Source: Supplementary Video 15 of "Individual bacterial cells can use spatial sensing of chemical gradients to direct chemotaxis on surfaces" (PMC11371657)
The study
The authors film Pseudomonas aeruginosa, which crawl on surfaces by extending and retracting type IV pili (twitching), in microfluidic channels, and test what kind of information the cells use to sense gradients of the chemoattractant succinate.

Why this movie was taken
It is one of 16 fields in which cells meet a succinate gradient whose direction is switched by 180° during filming; the authors scored cells that were stationary after the switch. Cells (white) are a ΔpilT strain expressing PilT-YFP, a fluorescent version of the pilus retraction motor; bright spots show where it accumulates. False-colour blue is a dye marking the medium with succinate (2 mM); the other stream has none. The bottom arrow points towards increasing succinate. Flow runs from top to bottom. Fluorescence images were taken about every 2.5 min; the printed clock runs from 0 to 60 min. The movie includes pauses, and scored cells are labelled. Scale bar 10 µm.

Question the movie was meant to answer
Does the distribution of PilT-YFP within stationary cells change after the gradient is switched, and if so, is it related to the gradient's direction?

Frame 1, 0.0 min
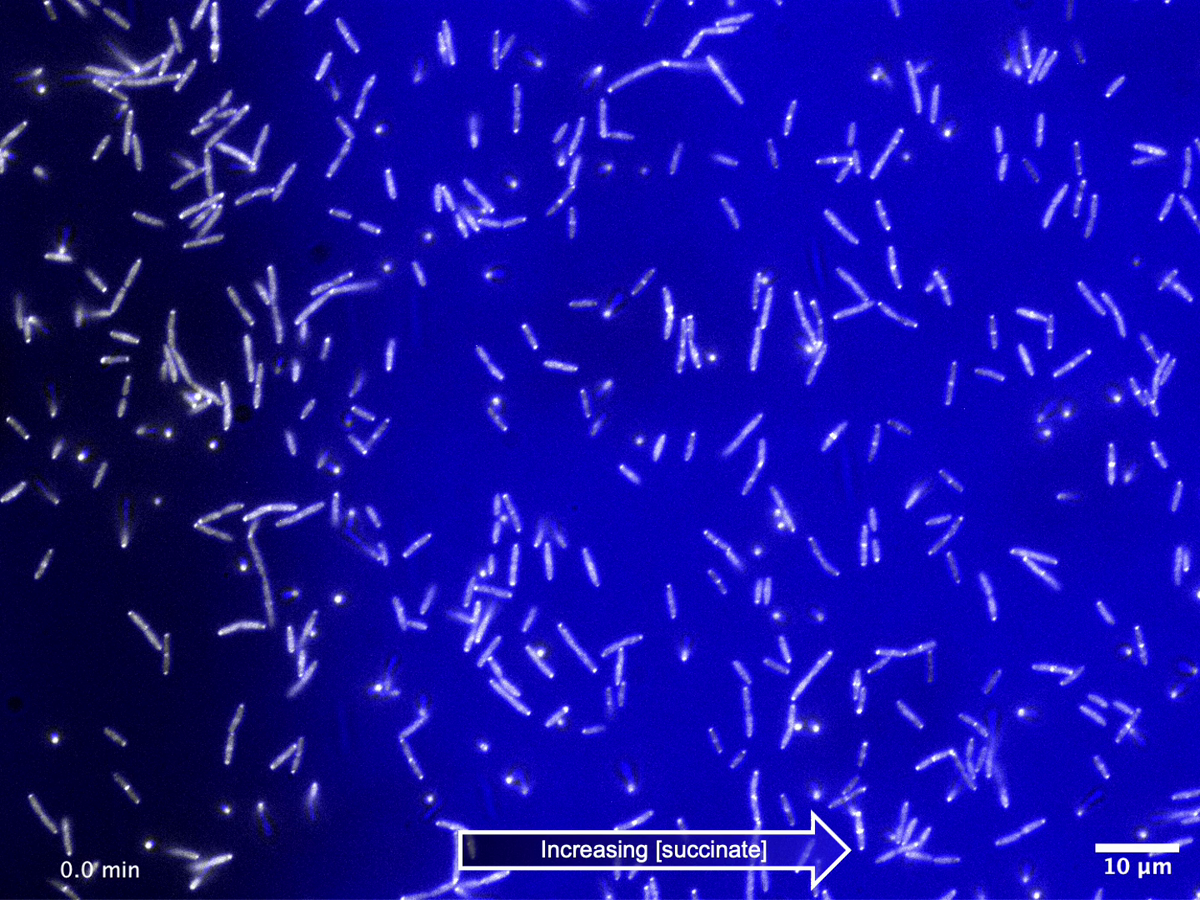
Each rod is a Pseudomonas aeruginosa cell attached to the surface, and it crawls by extending type IV pili from a pole, letting them grip the surface, and reeling them in. From other work, the ATPase PilB drives extension, PilT powers retraction, and the Pil-Chp pathway regulates the pili; a cell reverses by moving pilus activity to its opposite pole. Here PilT-YFP stands in for the missing native PilT, so its spots report where retraction motors gather, though not whether they are pulling.

At the start, motors are concentrated at the poles over a dimmer signal along the cell body. Many cells have spots at both ends, often unequal, and others at mainly one. A few carry a mid-body spot, perhaps at a division site where new poles will form. Isolated round spots are probably cells tilted or standing on end.

Succinate rises across the flow, steeply near the succinate-poor side and apparently levelling off beyond it. Cells point many ways, with no obvious population-wide bias of PilT toward succinate by eye. Reversing the gradient will test whether stationary cells move PilT between poles. Because local concentration may also change during the switch, the direction of any redistribution matters, as well as its timing. One frame cannot show which cells are stationary.

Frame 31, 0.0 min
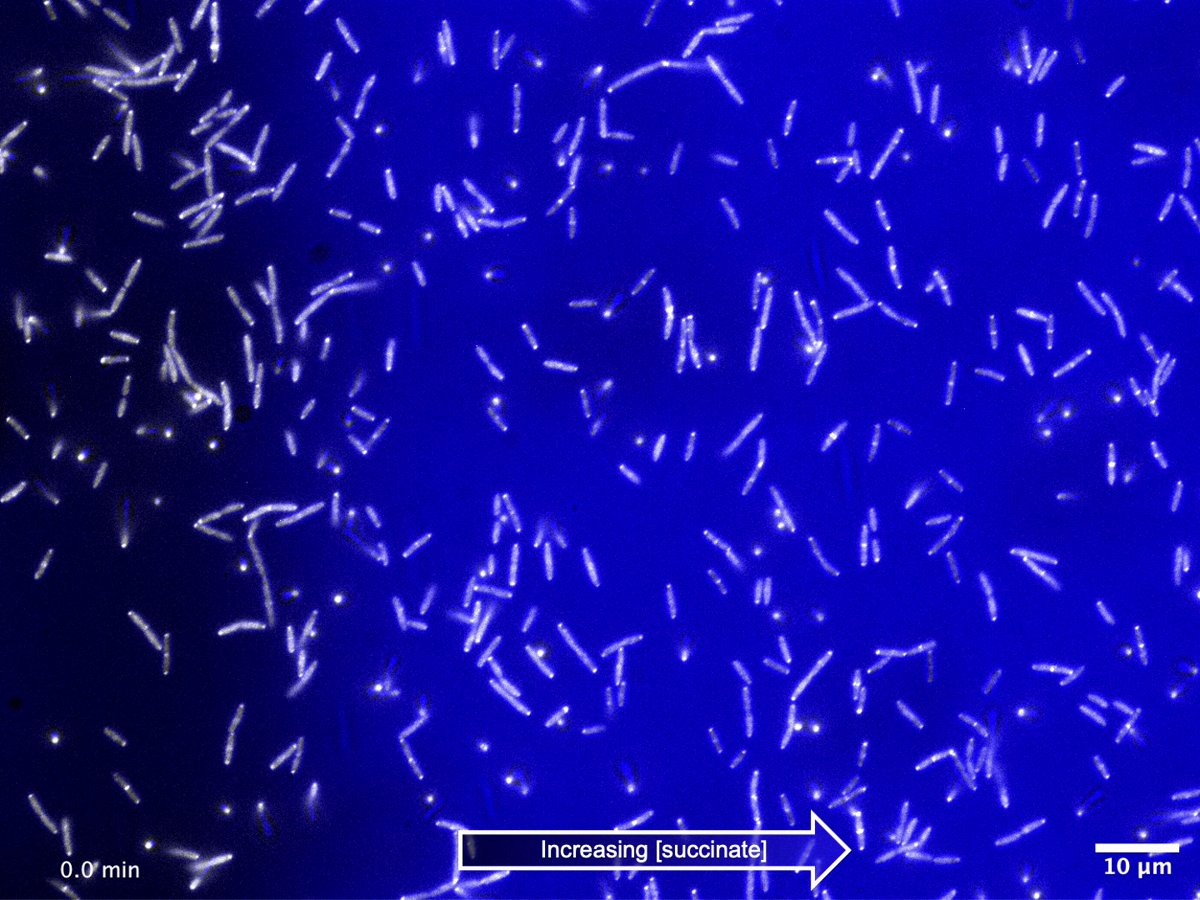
No biological time has passed: the clock still reads 0.0 min, and every cell, PilT-YFP spot and the succinate profile match the previous frame, so this is the movie's opening pause. The unchanged spots therefore cannot be taken as evidence that PilT stays put at the poles, or that these cells are stationary. That needs later time points, and even then images about 2.5 min apart could miss a brief relocation of motors to the opposite pole and back.

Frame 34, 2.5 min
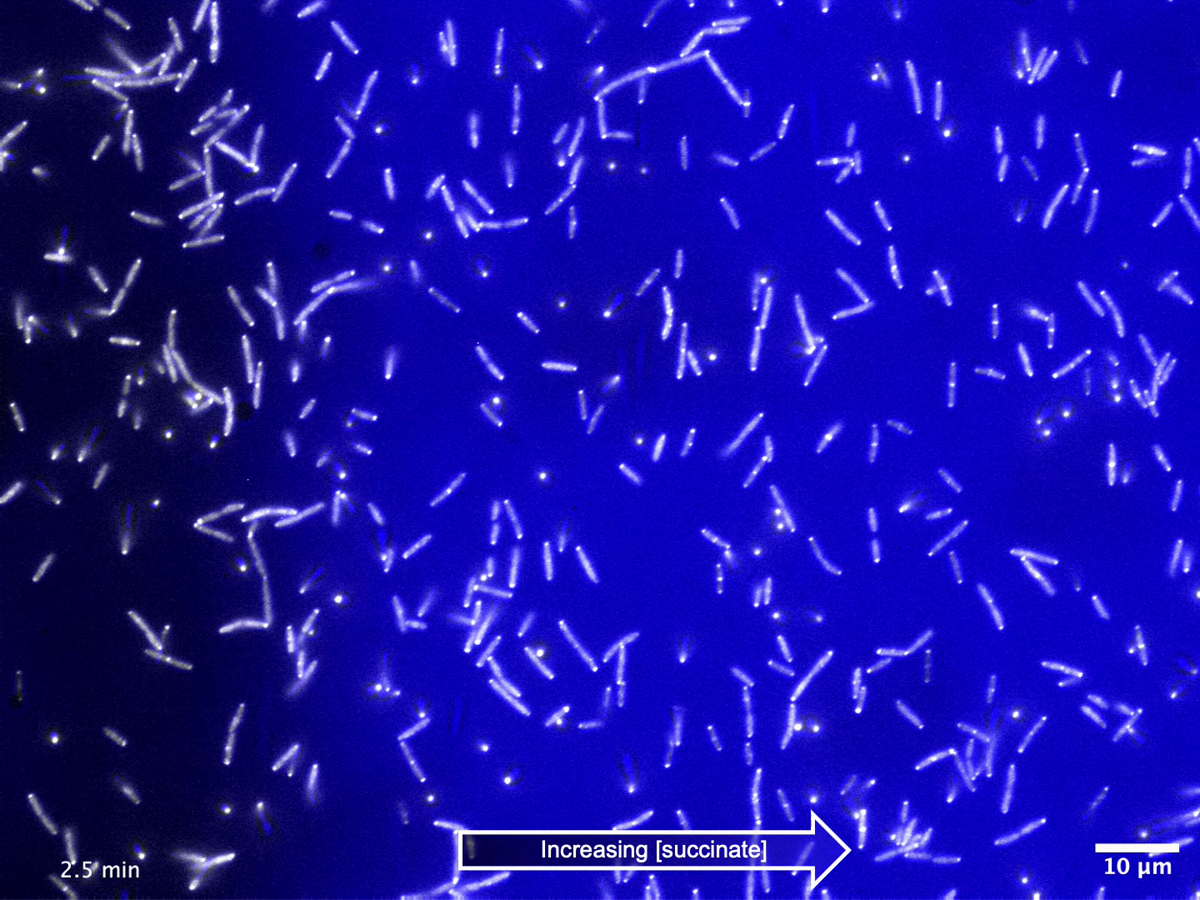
The population is a mix of cells that hold their place and cells that move, while succinate still rises in its original direction, so this is behaviour before the switch. Most rods, including much of the clustered group on the succinate-poor side, keep their position and orientation over 2.5 min. Their PilT-YFP stays mainly polar, so those accumulations generally persist between images in cells that go nowhere.

Elsewhere, rods have swivelled, shifted, left their spots or appeared on bare surface. Pilus retraction probably drives much of this, which would mean PilT-YFP works as a motor, but flow, detachment and new attachment could contribute. Some isolated round spots now trail a blurred body, supporting the idea that they are cells standing on one pole.

A long rod or end-to-end pair in the succinate-poor region shows brighter mid-length and end spots. This could be motor recruitment, perhaps at a division site, or a small change in tilt or focus. I see no shared shift of PilT along the gradient.

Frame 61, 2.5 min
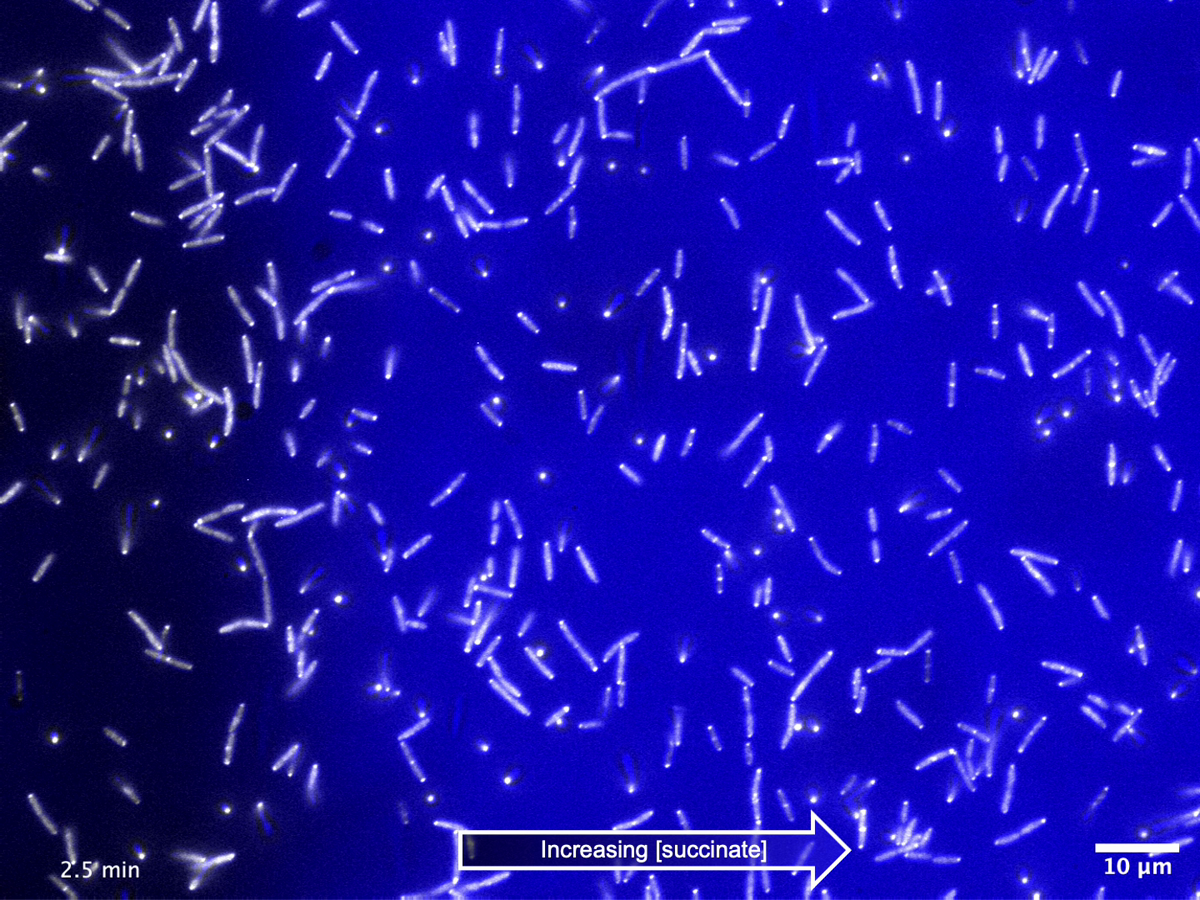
The bacteria show no new behaviour here. The clock still reads 2.5 min, and the rods, their PilT-YFP spots and the succinate profile all match the previous frame, so this is most likely the same image held on screen. The unchanged polar spots therefore don't count as a second observation that retraction motors stay at their poles, and the resting rods can't be scored as stationary for any longer than before.

The evidence so far is one 2.5 min step, with succinate still rising in its original direction. That gives only a short baseline for how much PilT varies between poles without a gradient reversal, and any redistribution after the switch will have to be judged against that variation.

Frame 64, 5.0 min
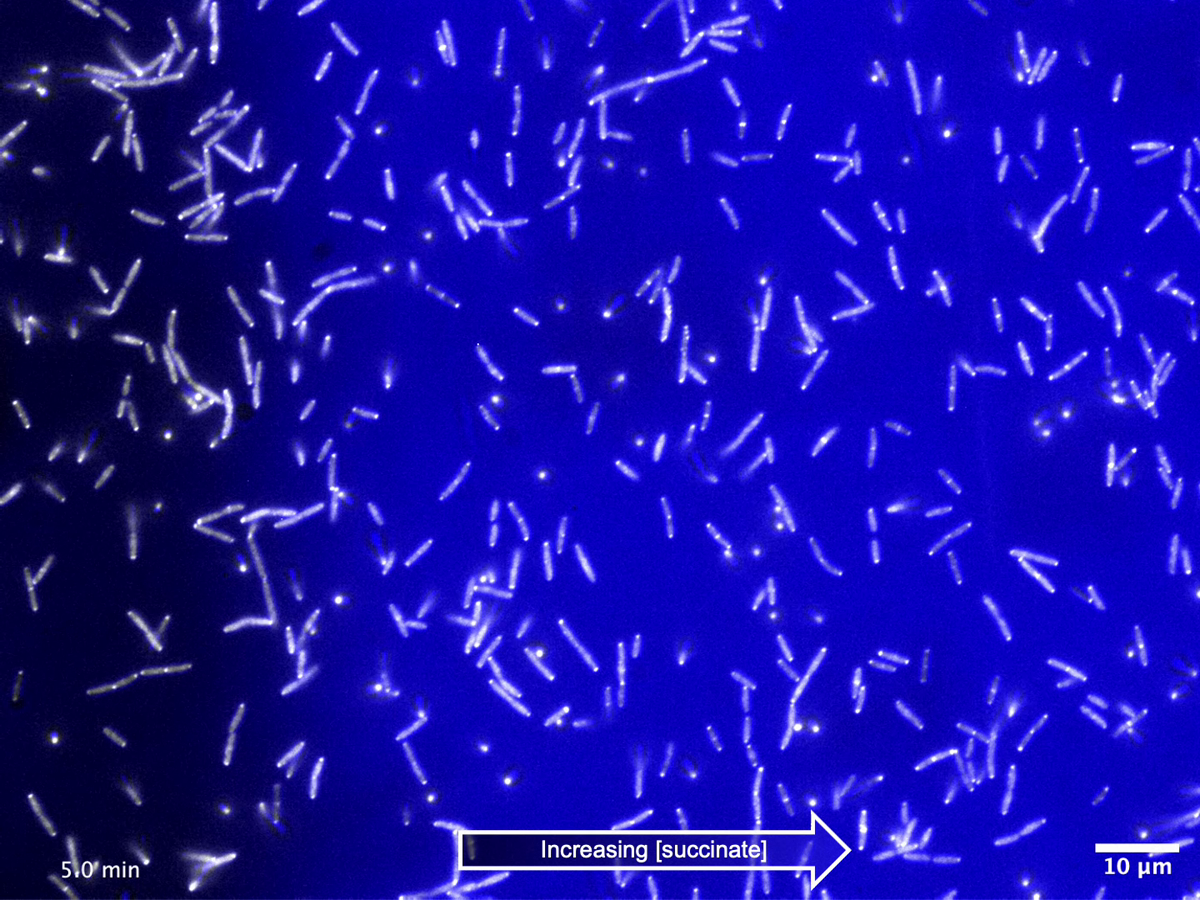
The population still mixes resting and moving cells under the original gradient, so this adds a second pre-switch interval to the baseline. Most rods, including the dense group and the bent chain of cells on the succinate-poor side, barely move and keep PilT-YFP at their poles. I see no common shift of motors along the gradient, though subtle changes in the ratio between poles would need measuring.

Other cells rearrange within 2.5 min, probably by pilus retraction, with flow or fresh attachment also possible. On the succinate-poor side, a single rod gives way to an end-to-end pair with mid-body PilT spots; that is too much added length for growth, so a second cell must have arrived or lain down. Mid-body spots may mark future poles at division sites. Nearby, some compact spots are replaced by full rods, consistent with upright cells tipping flat, which would alter apparent PilT brightness without any motor relocating.

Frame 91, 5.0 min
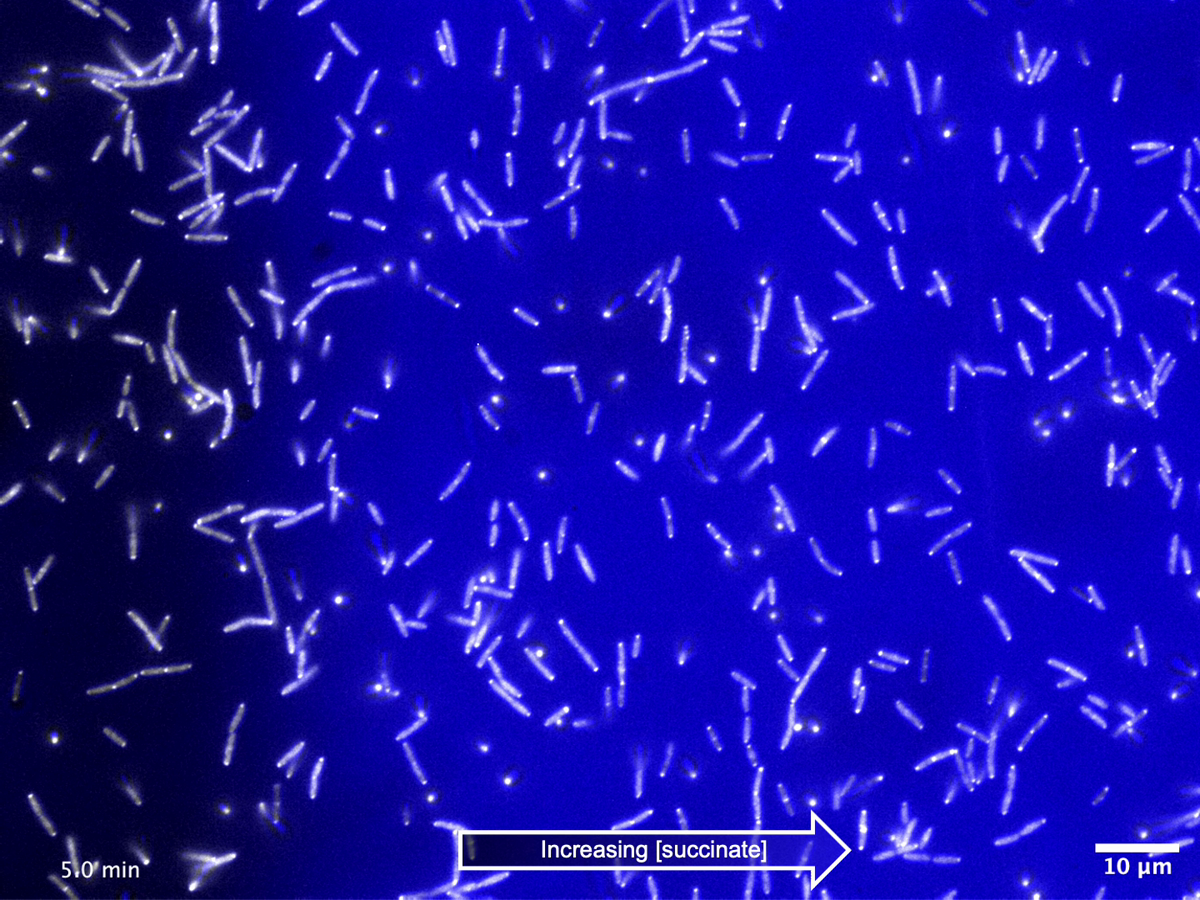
The bacteria show nothing new: the clock still reads 5.0 min, and every rod, PilT-YFP spot and the succinate profile match the previous frame, so this is the same image held on screen. The steady polar spots are therefore not a third sign that retraction motors stay put, and no cell can be counted as stationary for longer than before.

The pre-switch baseline remains three images spanning 5 min, with succinate still rising in its original direction. Over that time most resting cells kept PilT at their poles, so what to look for after the reversal is a resting rod whose brighter pole changes while its body keeps its position and tilt.

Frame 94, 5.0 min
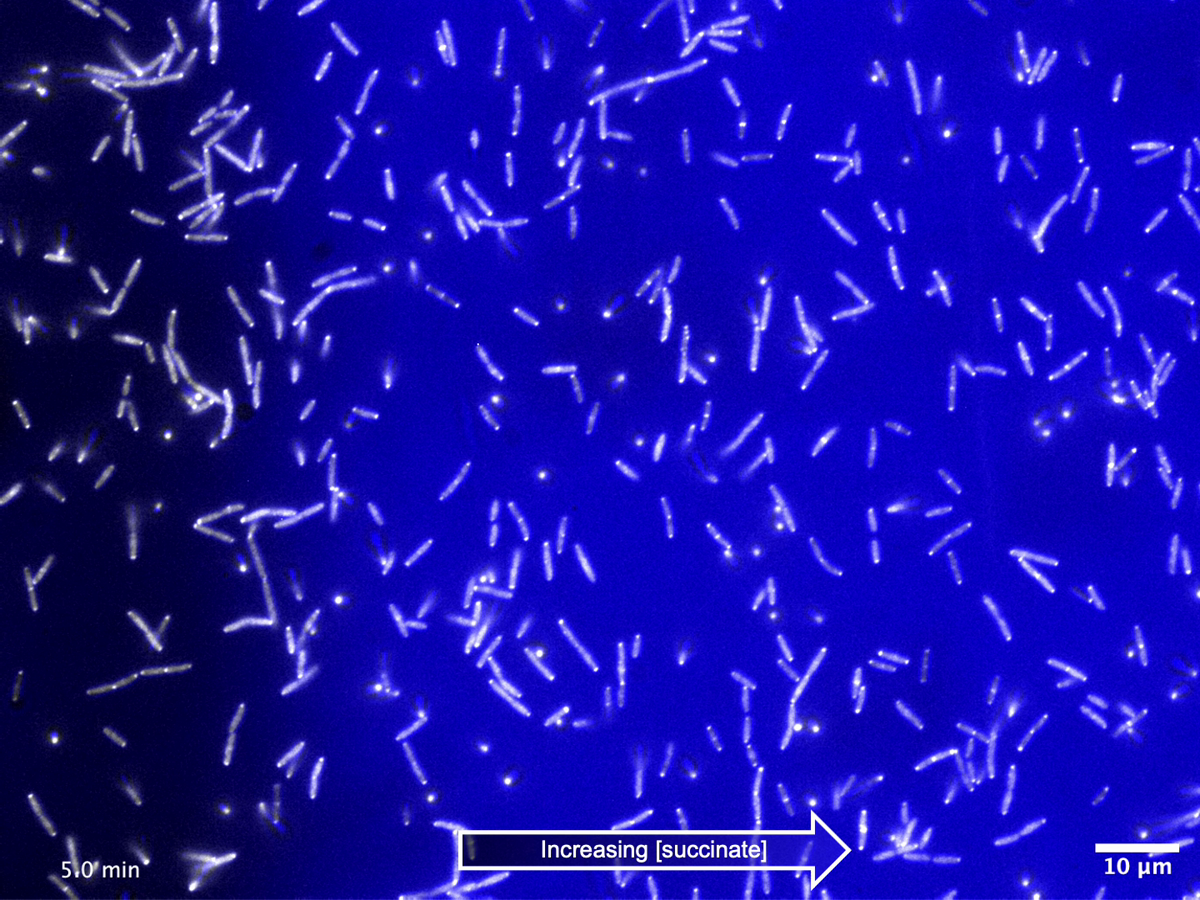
The bacteria show no further behaviour: the clock remains at 5.0 min, and the rods, their PilT-YFP spots and the succinate profile are unchanged, down to the tilted cells whose bodies blur away from the surface. Living cells sampled again would probably differ somewhere, since both earlier 2.5 min steps moved some rods, so this is still the same image held on screen.

It therefore says nothing more about how long retraction motors stay at a pole, and the pre-switch baseline stays at three images with succinate rising in its original direction.

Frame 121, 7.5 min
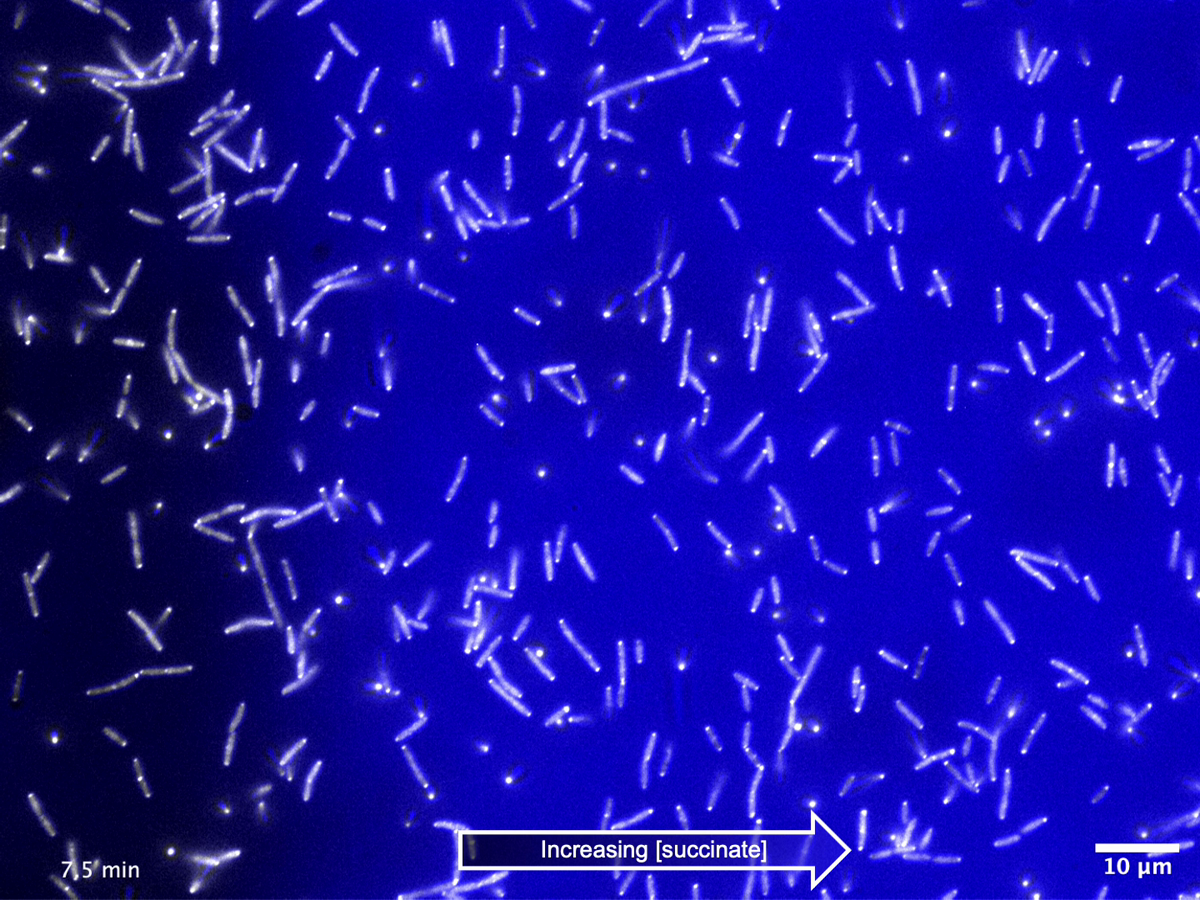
The original gradient persists, so this third 2.5 min step extends the pre-switch baseline to 7.5 min. The resting cells remain steady: the bent chain and most of the dense group on the succinate-poor side, and many rods in the richer medium, hold position with PilT-YFP still mainly at their poles. I see no shared movement of motors along the gradient.

Against that background, individual cells detach from neighbours or re-orient. On the succinate-rich side, an L-shaped pair has come apart: one rod stays while its partner now lies clear of it, plausibly pulled away by pilus retraction. Several blurred, tilted bodies are replaced by sharp rods, consistent with cells lying down, though arrivals could look the same. A faint curved smear in mid-field suggests a rod swinging about an anchored pole during the exposure, perhaps when a pilus released or flow pushed its free end. Such tilting and swinging changes apparent polar brightness, so it could mimic motor relocation.

